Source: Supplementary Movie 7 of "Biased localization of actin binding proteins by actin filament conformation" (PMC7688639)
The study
The authors ask how proteins that bind actin filaments come to sit on particular actin structures when all share one cytoplasm. They study tandem calponin homology domains (CH1–CH2), a common actin-binding domain, using live cell imaging and single molecule binding measurements on purified filaments.

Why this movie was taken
It is part of a comparison of native CH1–CH2 domains with the actin-binding domain of utrophin (utrnWT), often used as a general F-actin marker. Live PLB cells, a line differentiated into motile neutrophil-like cells, express both probes. Green is utrnWT; magenta is the actin-binding domain (ABD) of nesprin II, a protein that links actin to the nucleus. Where both are strong, the overlay looks white. No drug treatment is mentioned. It is a single two-colour panel with several cells in view. The methods describe confocal imaging at 37 °C on fibronectin-coated glass with a 60x objective. The printed clock runs from 0 to 230 sec over 24 frames, about 10 s apart. There is no scale bar in the frames.

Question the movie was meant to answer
How are the two probes distributed relative to each other within each cell, and how does this change as the cells move and change shape?

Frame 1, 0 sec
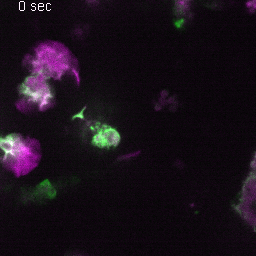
Neutrophil-like PLB cells crawl by assembling a branched actin network that pushes a thin lamellipodium forward, while contractile, myosin-rich cortex retracts the rear. The filaments in these regions differ in age, tension, geometry and decorating proteins, yet all are exposed to the same cytoplasm. Here each cell carries two related CH1–CH2 domains, utrnWT and the nesprin II ABD. If both simply reported filament density, their ratio should be roughly uniform across a cell; regional differences would point to selective binding, although unbound probe can also add signal in thick regions.

The probes are already segregated. In the spread cell beside the dim, utrnWT-dominated one, nesprin II ABD fills a broad, fan-like sheet, whereas utrnWT concentrates at the opposite side on ridges around a dark hollow, where both probes overlap. The lobed cell or touching pair nearby repeats this, with a nesprin-rich dome joined to a folded, utrnWT-rich body. The fans are probably lamellipodia and the utrnWT zones cell body or rear cortex, but one frame cannot show direction of travel. A compact, rounded cell is strongly utrnWT-labelled along its cortex and small surface protrusions. Because expression probably varies between cells, the contrast within a cell is the more reliable evidence.

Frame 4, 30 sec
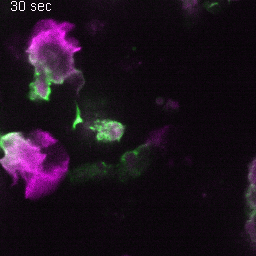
The cells are crawling, and the direction of travel now confirms that nesprin II ABD marks advancing fronts and utrnWT marks trailing cortex. In the lobed cell, probably one cell since both halves shift together, the nesprin-rich front advances and becomes a ruffled crescent. Its rear narrows into a uropod-like tail outlined by utrnWT. A nesprin-rich lobe at that rear loses more than half its nesprin signal within 10 s while utrnWT rises slightly, and it is largely withdrawn by 20 s; withdrawal as well as probe exchange could explain the switch. From the same cell's flank, a curved nesprin-rich process reaches toward the utrnWT-rich spike beside the compact cell, then by 30 sec thins to a faint strand carrying both probes, perhaps a tether or retraction fibre. The neighbouring spread cell throws out a wide nesprin-rich sheet while utrnWT stays at the opposite end.

The faint nesprin strip now appears to be the front of another polarised cell, with utrnWT on the cortex behind it; it may belong to the dim utrnWT-dominated cell noted earlier. The compact cell barely moves and stays utrnWT-rich. Nesprin II ABD probably favours newly assembled lamellipodial filaments and utrnWT older, contractile ones, but filament age and tension are not measured here.

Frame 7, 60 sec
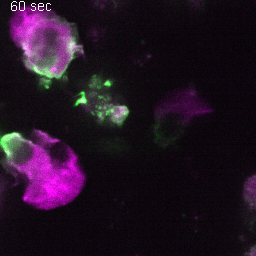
The cells are repolarising without mixing the two actin pools, so probe position follows local actin state as fronts and rears are remade. In the ruffled, formerly lobed cell, a new nesprin-rich lobe grows from one side of the old front. The spiky flank loses nesprin dominance and gains utrnWT, as expected if a protrusion stalls and becomes cortex. Its tail is largely drawn in during the last 10 s, leaving a utrnWT-lined rear and small utrnWT-positive remnants, consistent with rear contraction.

The large spread cell keeps widening its nesprin-rich fan and fills in much of the dark gap. Its rear, where both probes overlapped, resolves into a utrnWT-rimmed cap around a dimmer body. At 40 sec the dim body's utrnWT outline meets that of the faint cell, so the two are either one elongated cell or touching neighbours. By 60 sec the faint cell broadens its nesprin-rich front with utrnWT behind, while the dim body blurs and fades, perhaps lifting out of the focal plane.

The compact cell no longer stays compact: it loosens into utrnWT-rich puncta beside a shrinking dense body. From about 50 sec it and its spike shift together toward the ruffled cell, possibly after partial detachment from the glass.

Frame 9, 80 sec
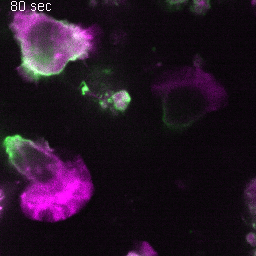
The cells keep a single polarity axis when one front dominates and share it when fronts compete, and the probes follow both cases. In the large spread cell, the nesprin-rich fan advances while the dark, utrnWT-edged cell body moves into its base. The utrnWT cap condenses into a knobbly uropod, and a side ruffle shrinks against the flank as both probes come to overlap there. Within the fan, nesprin II ABD is now strongest in a band behind the margin, with dimmer patches at the edge, so filament age alone may not set its binding; thickness or adhesion could contribute.

The upper cell corrects my earlier reading: its spiky flank did not settle into cortex but became a second front within 20 s, nesprin-rich at its margin with mixed signal behind, while the older lobe dims.

The faint cell's front spreads into an arc around its body, with utrnWT confined to a thin rear rim. The compact cell loses most puncta and is left as a utrnWT-rimmed body, tethered by a thin strand, probably a retraction fibre.

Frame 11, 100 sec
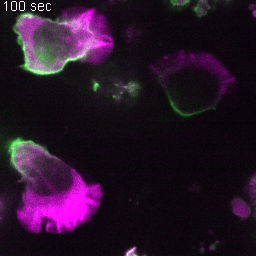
The upper cell has settled the competition in favour of its newer front. Its spiky edge first sharpens into nesprin-rich points. Within the next 10 s a thin sheet with nesprin II ABD but little utrnWT spreads past them, leaving the former margin inside as ridges carrying both probes. The older lobe gains a utrnWT rim. At the rear, a small mixed protrusion turns utrnWT-dominated and is then largely drawn in. New protrusions thus start nesprin-rich and gain utrnWT as they stall or retract, probably as branched actin is remodelled into contractile cortex.

In the large cell, radial nesprin-rich ridges now reach the fan's margin, so the dim edge I noted was transient. The margin then becomes notched, suggesting uneven protrusion or ruffling, while one shoulder of the fan and the side ruffle withdraw. The body advances behind it under a utrnWT-capped rear.

The faint cell's front and utrnWT-lined rear advance together, as in coordinated crawling. The compact body turns hazy, probably lifting out of focus.

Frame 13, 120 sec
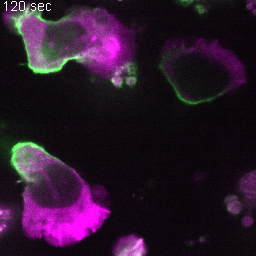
The upper cell shows that its front and rear are not fixed. Its front ridges collapse within 10 s around a small nesprin-lined hollow, possibly a closing ruffle or macropinocytic cup, which then gives way to a bright nesprin patch inside a broad, soft-edged sheet. Meanwhile its rear corner gains mixed signal and then pushes out a small nesprin-rich sheet beyond a utrnWT-rich base. Nesprin II ABD therefore follows local protrusion rather than the cell's overall front.

The large cell advances and heals its notched margin: the gap is enclosed as a hole, then filled. Its side lobe dims, through thinning or lifting. The dark body, probably containing the nucleus, follows, while the knobbly uropod smooths into a utrnWT cap. A short flank spike shifts from nesprin-rich to utrnWT-rich as it persists.

The faint cell keeps crawling, with utrnWT creeping up one flank where a nesprin-rich corner withdraws. The compact cell's haze was not a lasting loss: utrnWT-rimmed, bleb-like spheres reappear and reach the upper cell's front.

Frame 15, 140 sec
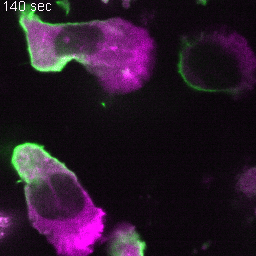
The cells are strengthening single fronts while their flanks become rear-like cortex. In the upper cell, the nesprin-rich sheet at the rear corner is short-lived: within 10 s it turns utrnWT-rich, then shrinks. Its leading sheet spreads forward, and utrnWT extends along the straightened flank and thickens at the concave waist, probably where cortex contracts. The bleb-like spheres vanish within 10 s as this front arrives, and a bright spot carrying both probes appears within the front there. It may mark engulfment or contact, though loss of focus remains possible.

The large cell narrows its fan: one side and a brief corner sheet withdraw, and nesprin II ABD concentrates toward the opposite side. UtrnWT creeps forward along both flanks, while the rear cap hardly moves and the cell stretches, suggesting an anchored rear. The nesprin-positive line dividing the dark body may be a cleft between nuclear lobes.

The faint cell keeps its utrnWT rear rim as it advances. The cell below the fan gains utrnWT along its far edge.

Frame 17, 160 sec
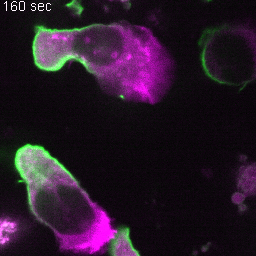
The cells are now moving as single-axis crawlers, with cortex consolidating behind each front. The upper cell pulls in its rear corner protrusion and rounds into a knob-like uropod evenly rimmed by utrnWT, which also extends forward along the waist. The dark, probably nuclear region follows the front. Within 10 s the two-probe spot becomes a nesprin-rich patch with a ridge reaching a pointed corner, so a ruffle or fold now seems likelier than engulfment. Small nesprin-lined rings near the dark region may be macropinosomes.

In the large cell, the body advances faster than the margin, compressing the fan into a crescent as one side withdraws and utrnWT extends along that flank. Nesprin II ABD is strongest where the fan meets the lower neighbour, whose nesprin-rich tip becomes a utrnWT-edged point. Contact may suppress the neighbour's protrusion, but its change began earlier.

The faint cell advances, leaving a utrnWT-positive spike, probably a retraction fibre. Another cell shows nesprin-positive, bleb-like spheres; unbound probe could contribute.

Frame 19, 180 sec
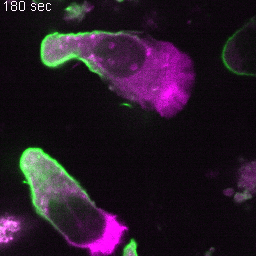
The cells are carrying single fronts forward while their rears follow and gather in. The upper cell's margin and dark region advance faster than its utrnWT-rimmed uropod, so the cell elongates. The ridge near its front corner breaks up, then gives way to a broad nesprin-rich patch, and mixed utrnWT signal creeps along the near flank. The nesprin-lined rings keep their places within the dark region as it travels, so macropinosomes now seem less certain; nuclear folds or vesicles beside the nucleus could explain them.

In the large cell, the dark body presses into a shrinking front that stays intensely nesprin-rich, while one side of the fan is lost almost entirely. The neighbour's utrnWT-edged tip still touches at 170 sec, then withdraws, opening a gap. It may be a retracting rear rather than a front halted by contact. The faint cell's spike is gone within 10 s as its smooth rear moves on. The other cell's bleb-like spheres gain utrnWT, possibly through cortex reassembly.

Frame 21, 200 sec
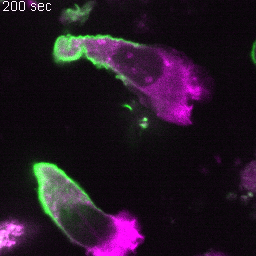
The cells are pulling their rears forward while their fronts rebuild. The large cell's rear, which I described as anchored, now advances; its rounded cap becomes angular and utrnWT thickens along one flank, as expected if contractile cortex is shortening the back. Its compressed nesprin-rich front spreads ahead of the dark body again and by 200 sec bulges from one shoulder. The neighbour's tip withdraws over the same interval, so relief of contact may help, though stronger rear contraction could also explain the renewed protrusion.

The upper cell's uropod folds inward by 190 sec, then pinches to a narrow neck, while the utrnWT-lined flanks wrinkle, probably because membrane and cortex gather as volume moves forward. Its front splits at a notch; within 10 s a dim nesprin-positive sheet extends beyond bright ridges on one side, while the other side forms a pointed corner, suggesting uneven protrusion or ruffling. The faint cell keeps its utrnWT rear rim as it leaves view.

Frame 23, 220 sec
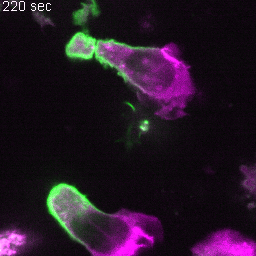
The cells show front and rear motion uncoupling, with advancing rears behind fronts that fold and rebuild. In the large cell, the utrnWT-capped rear keeps advancing and its angular corner rounds off, consistent with contraction drawing it in. The visible part of its front advances too: by 210 sec its dense nesprin II ABD band breaks into radial ridges with a dim fringe, and within 10 s a thin sheet, nearly free of utrnWT, spreads beyond bright ridges that probably mark its former margin. This repeats the upper cell's behaviour at 100 sec, although part of this front now lies outside the field.

The upper cell's front withdraws while its dark region keeps advancing. One corner folds into nesprin-rich ruffles, and by 220 sec a small lobe emerges beyond a bright ridge where the utrnWT-lined flank ends. Its uropod neck tightens until utrnWT cortex lines both sides, yet the knob travels with the cell. They probably remain connected, perhaps outside the focal plane, though incipient fragmentation is possible.

Another nesprin-rich cell edge spreads into view from below.

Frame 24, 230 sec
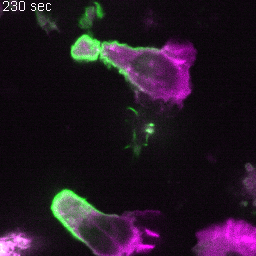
The cells end as they began, with nesprin II ABD in the changing fronts and utrnWT on the rear cortex, while individual protrusions turn over within 10 s. The upper cell shifts its protrusion to one front corner: its small nesprin-rich lobe swells into a broad, rounded sheet, leaving the former ridge inside, while the ruffled opposite corner withdraws to faint threads. Its uropod knob keeps pace with the body, and no dark gap opens at the narrow, utrnWT-lined neck, so the two probably remain joined.

The large cell does not sustain its new sheet in the part still in view. A dim nesprin-lined edge and two bright spikes remain, suggesting that the sheet thinned, lifted or partly retracted around stiffer folds or bundles. The lower neighbour advances its margin with radial nesprin-rich ribs. Both utrnWT-lined rears shift about as much as the remnants, so that motion may be field drift.

Selective, rapidly exchanging binding remains the likeliest explanation, but which filament property each probe recognises is untested here.

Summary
PLB cells crawl by building actin protrusions at the front while cortex draws in the rear. Throughout, nesprin II ABD dominates changing fronts, and utrnWT dominates trailing cortex, uropods and many flanks. The probes are already segregated at 0 sec. By 80 sec the upper cell has competing fronts, and by 100 sec the newer one wins. A nesprin-rich protrusion at its rear corner around 120 sec becomes utrnWT-rich by 130–140 sec and is drawn in by 160 sec. The faint cell keeps a nesprin-rich front until that front leaves view from about 140 sec, and a thin utrnWT rear rim until about 200 sec. The large cell's fan narrows from 130 to 180 sec as its dark, probably nuclear body moves into it. Its front rebuilds from 190 to 220 sec, partly beyond the field, but only a dim edge and spikes remain in view beside the body at 230 sec. Meanwhile, the upper cell's uropod forms a narrow neck. Probe position probably follows continual remodelling of distinct actin populations, with local probe balance changing over about 10–20 s.

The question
The movie clearly shows opposite enrichment: nesprin II ABD in advancing or ruffling fronts, utrnWT in rear and flank cortex, with a signal ratio that differs more than tenfold between the large cell's front and rear cap. The 80, 140 and 180 sec frames show this best. Separation is incomplete, with overlap on ridges, at transitions and within cell bodies. The pattern is remade as cells move, with new sheets starting nesprin-rich and stalled or retracting regions often gaining utrnWT (100 and 120–160 sec). Because regions within one cell differ, unequal expression alone cannot explain it. Front enrichment is not unique to nesprin II: in the study's other PLB movies, altered utrophin domains (utrnLAM, utrnΔN) also outweigh utrnWT at fronts, so utrnWT's scarcity there may be the more telling feature. Related domains separate similarly in Dictyostelium, filamin's toward the rear and α-actinin's toward the front, where binding strength and filament structure were both proposed as causes (PMC2275727). The movie only partly supports a mechanism: without a soluble volume marker, total F-actin or exchange measurements, unbound probe, affinity and filament age, tension or competing proteins remain unresolved.

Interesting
First, utrnWT appears late on stalled protrusions. At the upper cell's rear corner it takes over by 130 sec, while the protrusion is still spread, and retraction follows. Filaments may mature or be replaced by cortex. The sequence is fairly clear; the cause is not. Faster imaging with total F-actin, Arp2/3 and myosin II markers, plus inhibition of each, would test this.

Second, the upper cell's uropod narrows to a utrnWT-lined neck (200–230 sec) yet travels with the cell. A contractile ring-like cortex could constrict it, or the rear could fold or connect outside the focal plane. I am moderately sure of the neck, unsure of the mechanism; three-dimensional imaging with labelled myosin and membrane, then local inhibition, would help.

Third, a utrnWT-positive dot with little nesprin signal appears near the upper cell at 130 sec and is a thin strand by 180 sec; others lie nearby at 230 sec. They may be retraction fibres or cell remnants retaining stable actin. Thin fibres trailing from a HeLa cell with the same probe pair are instead nesprin-rich, so the strands may differ in origin or age. Membrane labelling, lineage tracking and photobleaching would test origin and turnover.

